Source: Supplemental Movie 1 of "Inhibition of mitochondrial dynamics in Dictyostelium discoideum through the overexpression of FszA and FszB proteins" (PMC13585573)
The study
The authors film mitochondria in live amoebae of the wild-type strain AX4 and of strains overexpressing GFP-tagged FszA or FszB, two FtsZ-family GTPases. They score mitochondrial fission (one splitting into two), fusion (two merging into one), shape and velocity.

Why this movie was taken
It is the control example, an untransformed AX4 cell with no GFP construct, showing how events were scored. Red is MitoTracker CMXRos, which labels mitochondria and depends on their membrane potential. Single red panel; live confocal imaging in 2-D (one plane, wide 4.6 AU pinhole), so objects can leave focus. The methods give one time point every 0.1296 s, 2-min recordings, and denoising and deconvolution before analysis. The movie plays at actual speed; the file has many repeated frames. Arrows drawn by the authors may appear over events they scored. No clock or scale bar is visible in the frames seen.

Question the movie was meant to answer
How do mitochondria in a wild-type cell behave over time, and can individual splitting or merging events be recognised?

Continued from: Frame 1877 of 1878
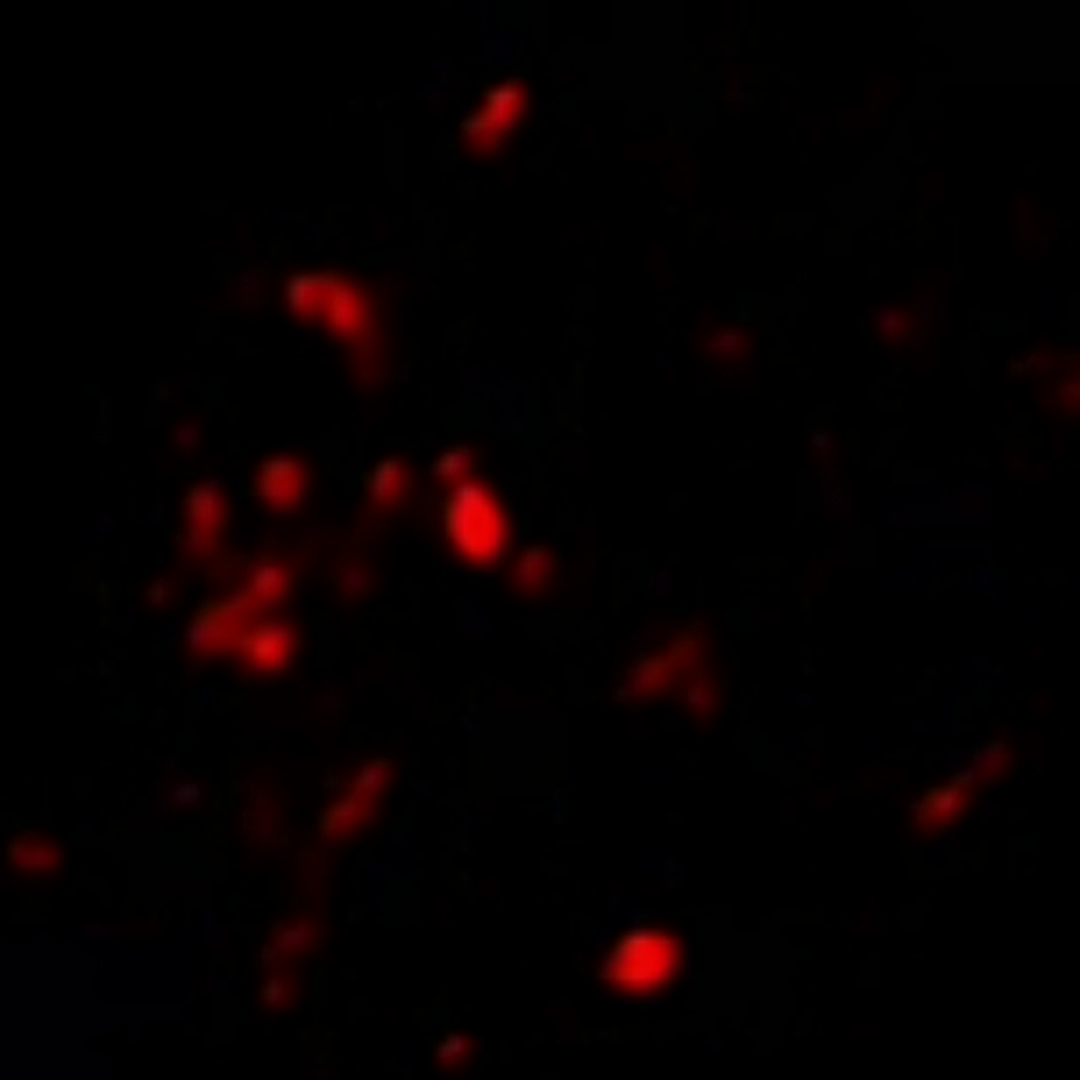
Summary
In this wild-type amoeba, mitochondria work as a mobile population of mostly separate spheres and short rods, with no lasting network, the usual form in this species (PMC3492061). MitoTracker labels them through their membrane potential, but brightness also changed with focus, so fading cannot be read as depolarisation. The frames show no clock, so times are frame numbers out of 1878; a new image comes about every 3.9 frames, so the clip covers roughly 62 s, about half of a 2-min recording.

Mitochondria moved in different directions throughout, some in stop-and-go fashion (273–337), which suggests motors on unlabelled microtubules. They also stretched and recoiled: the large central mitochondrion went from rod to sphere with a drawn-out stalk (337–453) and rounded up again by 513. Neighbours repeatedly touched, lined up and parted, most visibly at upper left (797–1037). Division candidates appeared from the first interval to the end, and fusion candidates recurred, often coming apart again. At 1877 the population was still largely separate. The authors mark two fissions and two fusions; one cell gives no rate, but earlier AX4 counts found the two balanced at about 0.8–1 per minute each (PMC3492061, PMC4801864).

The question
Partly. The movie clearly shows that wild-type mitochondria stay mostly separate, move constantly and change shape within seconds (compare 1, 337, 797, 1225 and 1877). Individual events can be recognised, mostly as candidates. The best splitting sequences run from lengthening through a waist to separation: the left-side rod (133–185), the right-edge body, whose two parts keep about the parent's signal (1037–1113), and the large lower mitochondrion with the mid-cell dumbbell (1389–1585). The two fissions the authors mark (near 750 and 1075) start from dimmer bodies; only the second shows a clear gap. Merging is weaker. Of the two marked fusions, the upper-right one (near 1000) became a rod but gave way to small bodies by 1113, while the lower-left one (near 1500) rounded into a single sphere that persisted until another mitochondrion reached it. Without depth or content mixing, contact and overlap remain alternatives, although in earlier work events were still found, and balanced, in small z-stacks (PMC3492061).

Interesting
First, constriction may be reversible. A lower mitochondrion was two touching spheres near 1065, one tapered body by 1097, pinched again by 1145 and compact by 1177. Division may have a step after the waist that can fail, or two bodies may have shifted in depth. Confidence is low to moderate. In other work, overexpressed FszB-GFP was present at most events yet lowered the rates of both (PMC7016976). Fast volumetric imaging with FszA and FszB labelled at native levels, plus photoactivated matrix GFP, would test it.

Second, separate mitochondria briefly formed lines and beaded strands, then dispersed (797–1037). Shared microtubules or short-lived tethers could bring them together for selective fusion. The alignment is fairly sure, its cause is not. Nocodazole is known to cut AX4 fission and fusion from about 0.8 to 0.1–0.2 per minute each (PMC4801864); whether it also abolishes the alignment could be tested with labelled tubulin.

Third, a broad hazy mass dispersed by 133, re-formed by 321–337 to about its starting area and brightness, and was gone by 489–513. It could be out-of-focus mitochondria or a stained endolysosomal compartment. Confidence in either is low. Z-stacks with a matrix marker and a lysosomal marker would separate them.

